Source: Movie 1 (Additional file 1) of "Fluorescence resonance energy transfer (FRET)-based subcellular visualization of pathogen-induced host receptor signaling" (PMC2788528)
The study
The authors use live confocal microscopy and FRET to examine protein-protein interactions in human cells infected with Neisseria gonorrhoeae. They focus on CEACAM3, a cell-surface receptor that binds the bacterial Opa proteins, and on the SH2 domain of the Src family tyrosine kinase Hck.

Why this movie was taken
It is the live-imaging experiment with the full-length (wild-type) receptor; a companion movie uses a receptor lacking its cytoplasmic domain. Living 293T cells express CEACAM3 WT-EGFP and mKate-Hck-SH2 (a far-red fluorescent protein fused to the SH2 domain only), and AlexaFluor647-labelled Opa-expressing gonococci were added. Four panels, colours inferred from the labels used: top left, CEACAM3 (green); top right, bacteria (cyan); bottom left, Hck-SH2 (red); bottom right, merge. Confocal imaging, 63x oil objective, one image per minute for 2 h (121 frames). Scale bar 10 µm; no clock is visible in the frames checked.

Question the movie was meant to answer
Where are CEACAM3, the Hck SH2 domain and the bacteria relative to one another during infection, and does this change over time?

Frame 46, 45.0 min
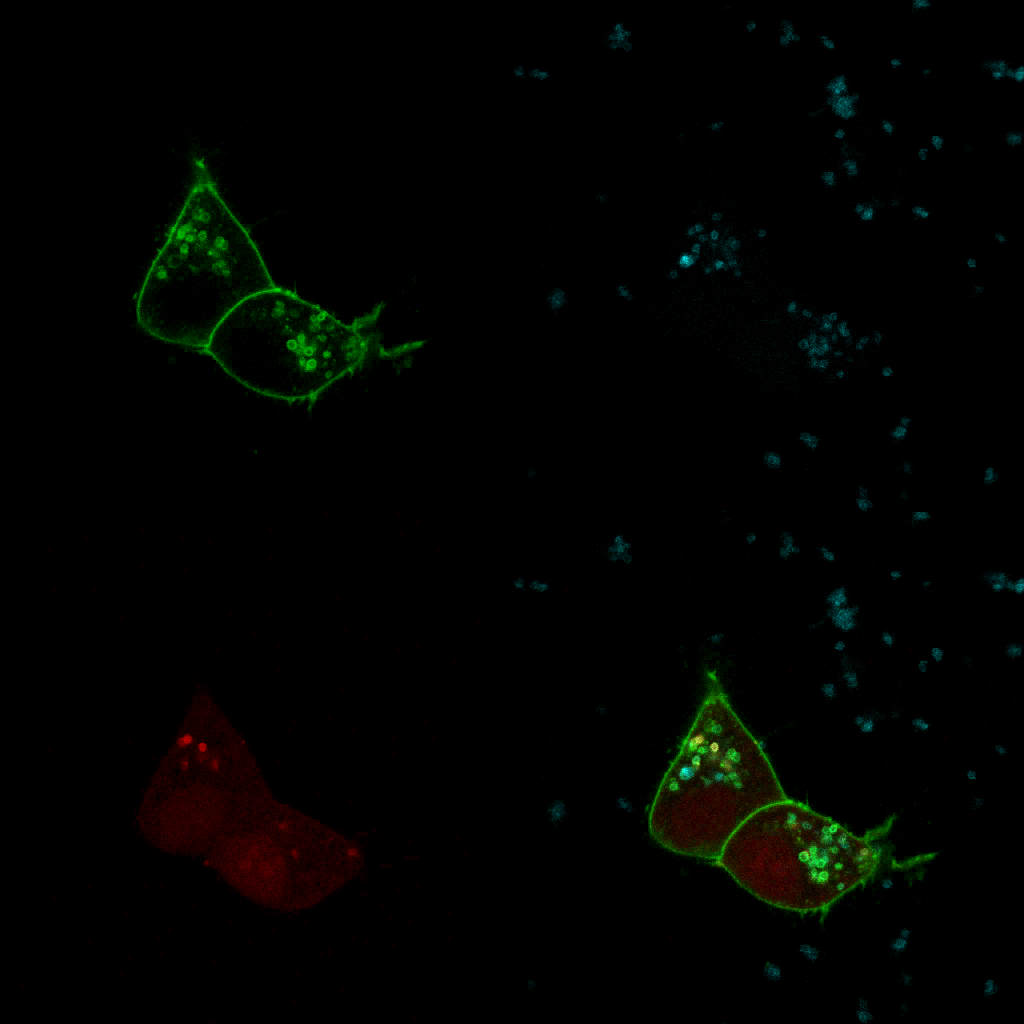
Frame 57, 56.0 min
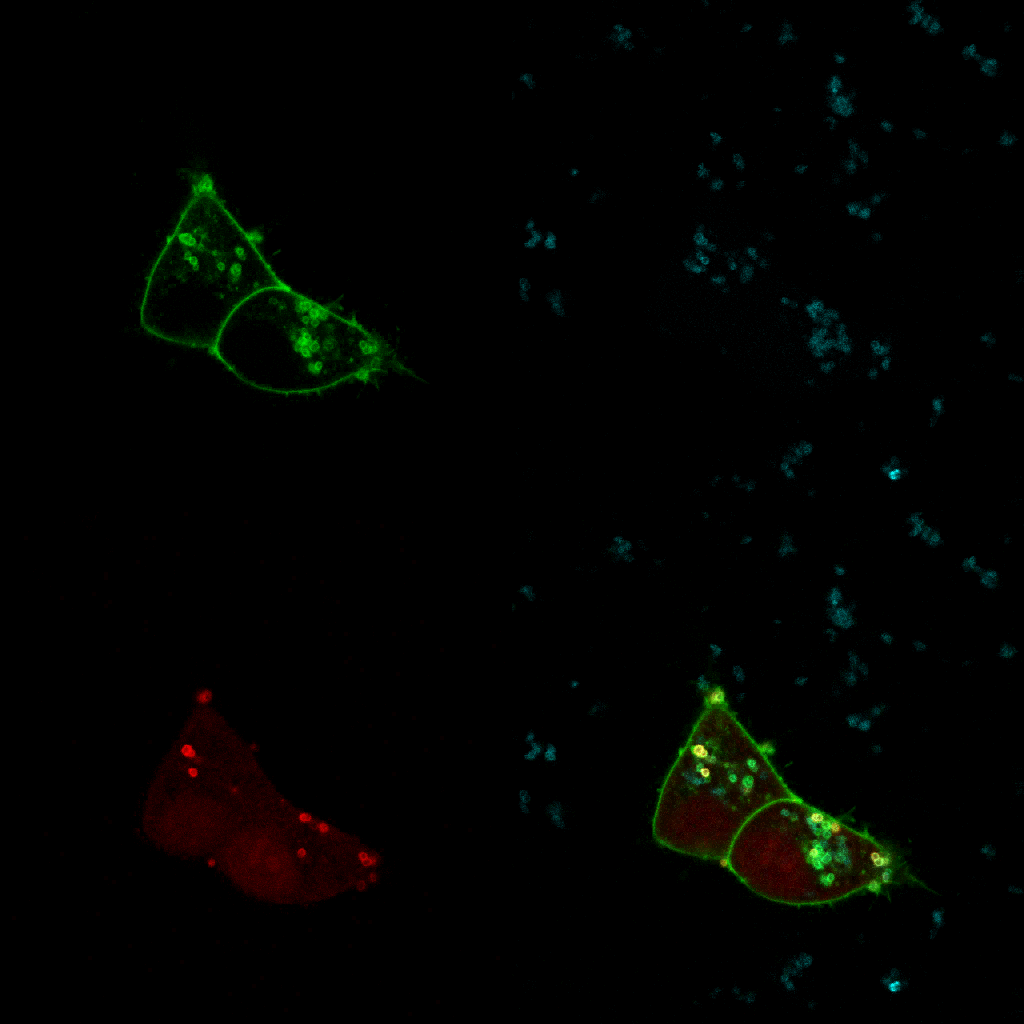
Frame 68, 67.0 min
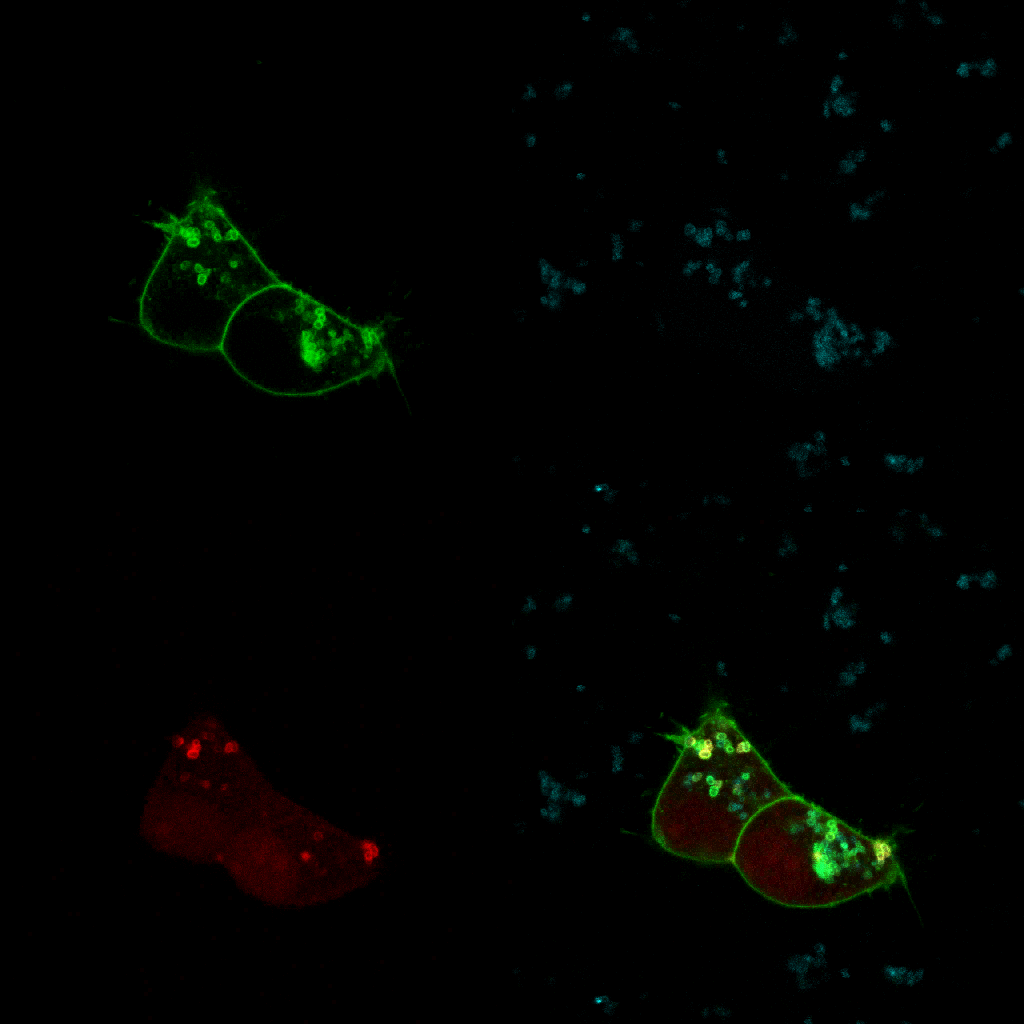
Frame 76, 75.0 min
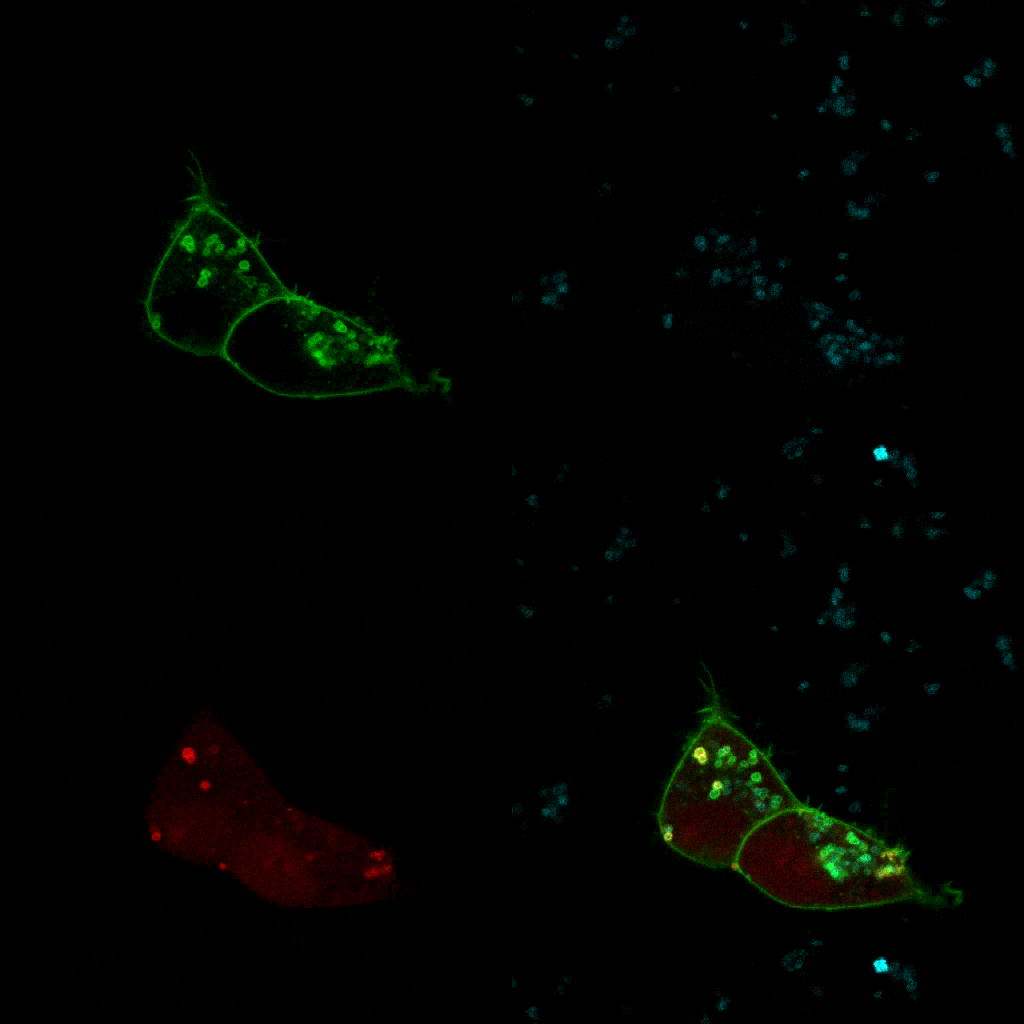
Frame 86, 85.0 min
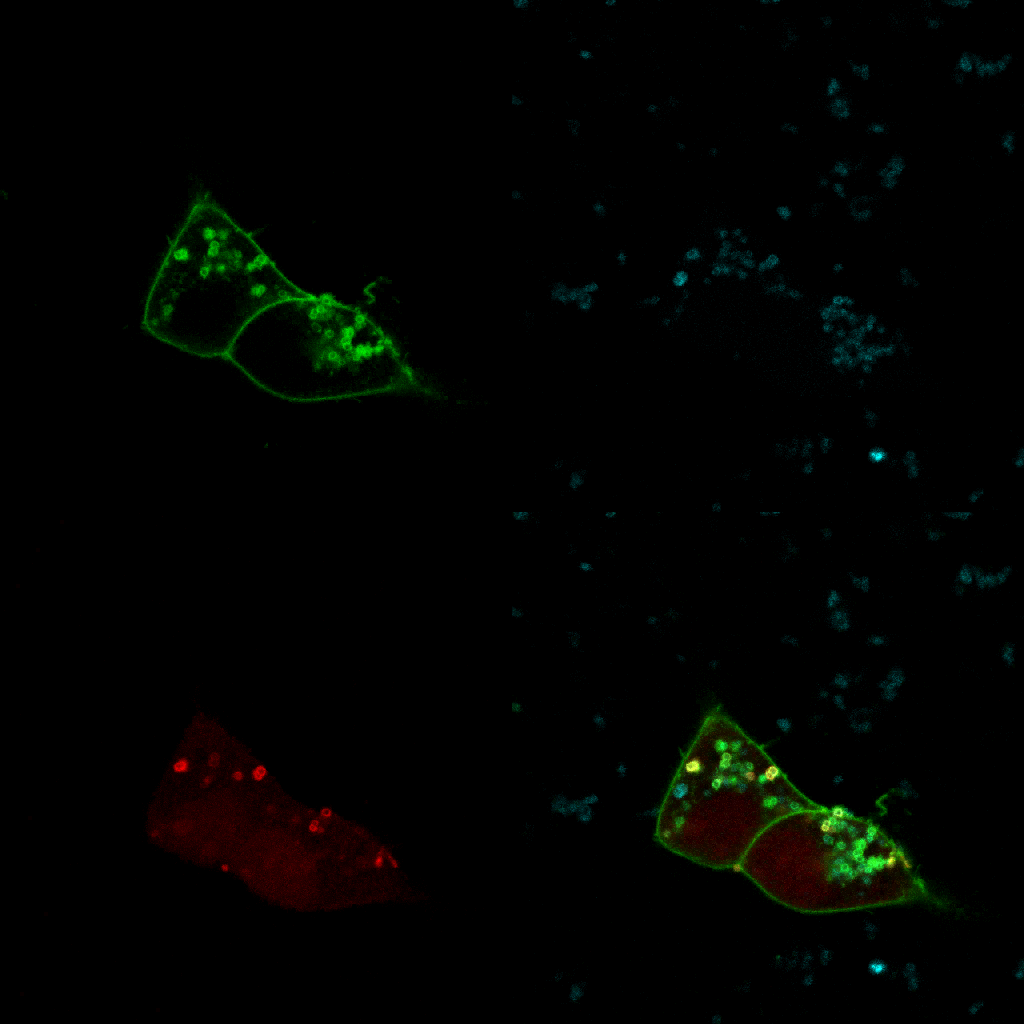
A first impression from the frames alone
Receptor-coated compartments in one cytoplasm keep SH2 docking for very different times. Frames: one deep ring carries Hck-SH2 from about 52 to 79 min, with a dip near 67, while a CEACAM3 ring travelling beside it has almost none. Strong docking at the lower cell's long edge lasts only about 88-92 min. Established: SH2 binding needs phosphotyrosine, which phosphatases remove. Inference: adjacent rings share the same cytosol, probe and bleaching, so the timer is probably in each compartment (phosphatase recruitment, incomplete closure, number of clustered Opa-receptor contacts). The spread of lifetimes is not explained by the background.

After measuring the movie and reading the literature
Some swallowed bacteria keep receptor signalling far longer
In one cell of one movie, a reporter that docks on an activated bacteria-binding receptor stayed on one receptor-coated compartment for at least 28 minutes while two neighbouring compartments carried little or none, although the authors describe the reporter as leaving within 5 to 10 minutes.

What cannot be tested here comes first: when each bacterium touched the cell, whether its compartment was closed, and whether the receptor was phosphorylated. The claim is therefore about docking seen in one plane of one wild-type movie, not lifetimes from contact.

When gonococci bind CEACAM3, its tail is tyrosine-phosphorylated and SH2 domains dock there. The source paper says Hck-SH2 leaves cell-associated bacteria within 5 to 10 minutes. The first reader noticed neighbouring receptor-coated rings that behave differently.

The central observation holds for the one ring followed by hand. It lies deep in the upper cell and is visible in every frame from 52 to 80 minutes, with an SH2-to-receptor ratio mostly near 1; an automatic gap-free track agrees. The ratio then falls to about 0.2 within five minutes while receptor signal hardly changes, later hovering near 0.5. A ring 1 to 2.6 micrometres away, equally rich in receptor, stays near zero for 15 minutes. A second, touching ring has little probe, perhaps only spill-over.

Two details change. The dip near 67 minutes is mostly focus, since receptor dims too, but red falls first for two frames. The lower cell's long-edge docking does not end at 92 minutes: positive rings are there from 83 minutes to the end, more than one ring contributing.

Across the movie, 7 of 294 gap-free track fragments last over 20 frames, against none in shuffled frames; with gaps allowed the contrast is much weaker, 10 against 4.2. Long docking is a minority. Most tracks are short, and rings leaving the plane cannot be told from rings losing probe. Without the receptor tail, 0 of 4051 spot detections carry probe, against 13.4% of 5509.

Interpretation is partly supported. Docking is local. But the empty neighbour enters the plane at 59 minutes and may simply be older. Unequal durations rest on one well-followed ring against the authors' figure. Other long tracks lie near the plasma membrane, so lasting surface connection is a serious alternative. Phosphatases, closure and clustering are untested.

That phagosomes in one cell follow separate schedules is in print (PMC9512794). For CEACAM3, Nck-SH2 on peripheral but not perinuclear bacteria is the nearest result (PMC3308951). What is left is a measured exception to 5-10 minutes. I call it a new case of a known kind.

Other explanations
1) Different age, same clock (about 0.4 for the neighbour contrast). For: no contact time is seen and the empty ring enters the plane at f60. Against as a full account: a uniform 5-10 min clock cannot give a >=28 min ring.
2) Several bacteria replacing one another (about 0.15-0.2 for the followed ring). For: one plane, 1-min interval, crowding, dim frames f67-71. Against: unbroken position and a gap-free automatic track. More serious for the f1-30 tip track and the long-edge track, where doublets and several rings are seen.
3) Open cup or invagination in cross-section (about 0.35; compatible with local control). For: other long tracks lie at or near the plasma membrane. Against: the followed ring lies well inside the outline. No outside-only stain or z-series.
4) Overexpressed SH2 shields phosphotyrosine and lengthens docking: plausible for absolute duration, does not by itself explain empty neighbours; untested.
5) Bleed-through, bleaching, duplicates: rejected; channels were recorded serially to avoid bleed-through.

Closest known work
PMC2788528 (opened, source): same movie, recruitment stated as transient, 5-10 min; no variation between compartments.
PMC3308951 (opened, passages), nearest for this receptor: Nck1-SH2 at peripheral but not perinuclear CEACAM3-bound gonococci, read as transient. Same coexistence of positive and negative bacteria; fixed cells, no durations. What is left as new: a followed ring >=28 min, deep in the cell.
PMC9512794 (opened, passages), nearest for the principle: phagosomes mature autonomously at different rates even within one cell and via one receptor. Acidification and fusion, not tyrosine signalling.
PMC12444860 (opened, passages): PIP3 reporter persists longer on neutrophil phagosomes than in macrophage models; a subset (~12%) pulses by re-opening. Different reporter, cell and cargo.
PMC7026191 (opened, passages): CEACAM3 review; little known about termination; SHP-1 counteracts phosphorylation.
PMC3386982 opened, no matching passage.

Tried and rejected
Tracking with 2-frame gaps: the shuffled null gave nearly as many tracks >15 frames (16 v 11.8), so only gap-free links are used. A static spot at the lower cell-cell corner was excluded. 'Dip and re-docking' not accepted: green dims too, though red leads at f67-68. '88-92 min only' rejected. The history of the empty ring before f60 was looked for and could not be seen. Automatic following of the touching partner jumped to the positive ring, so an offset search was used.

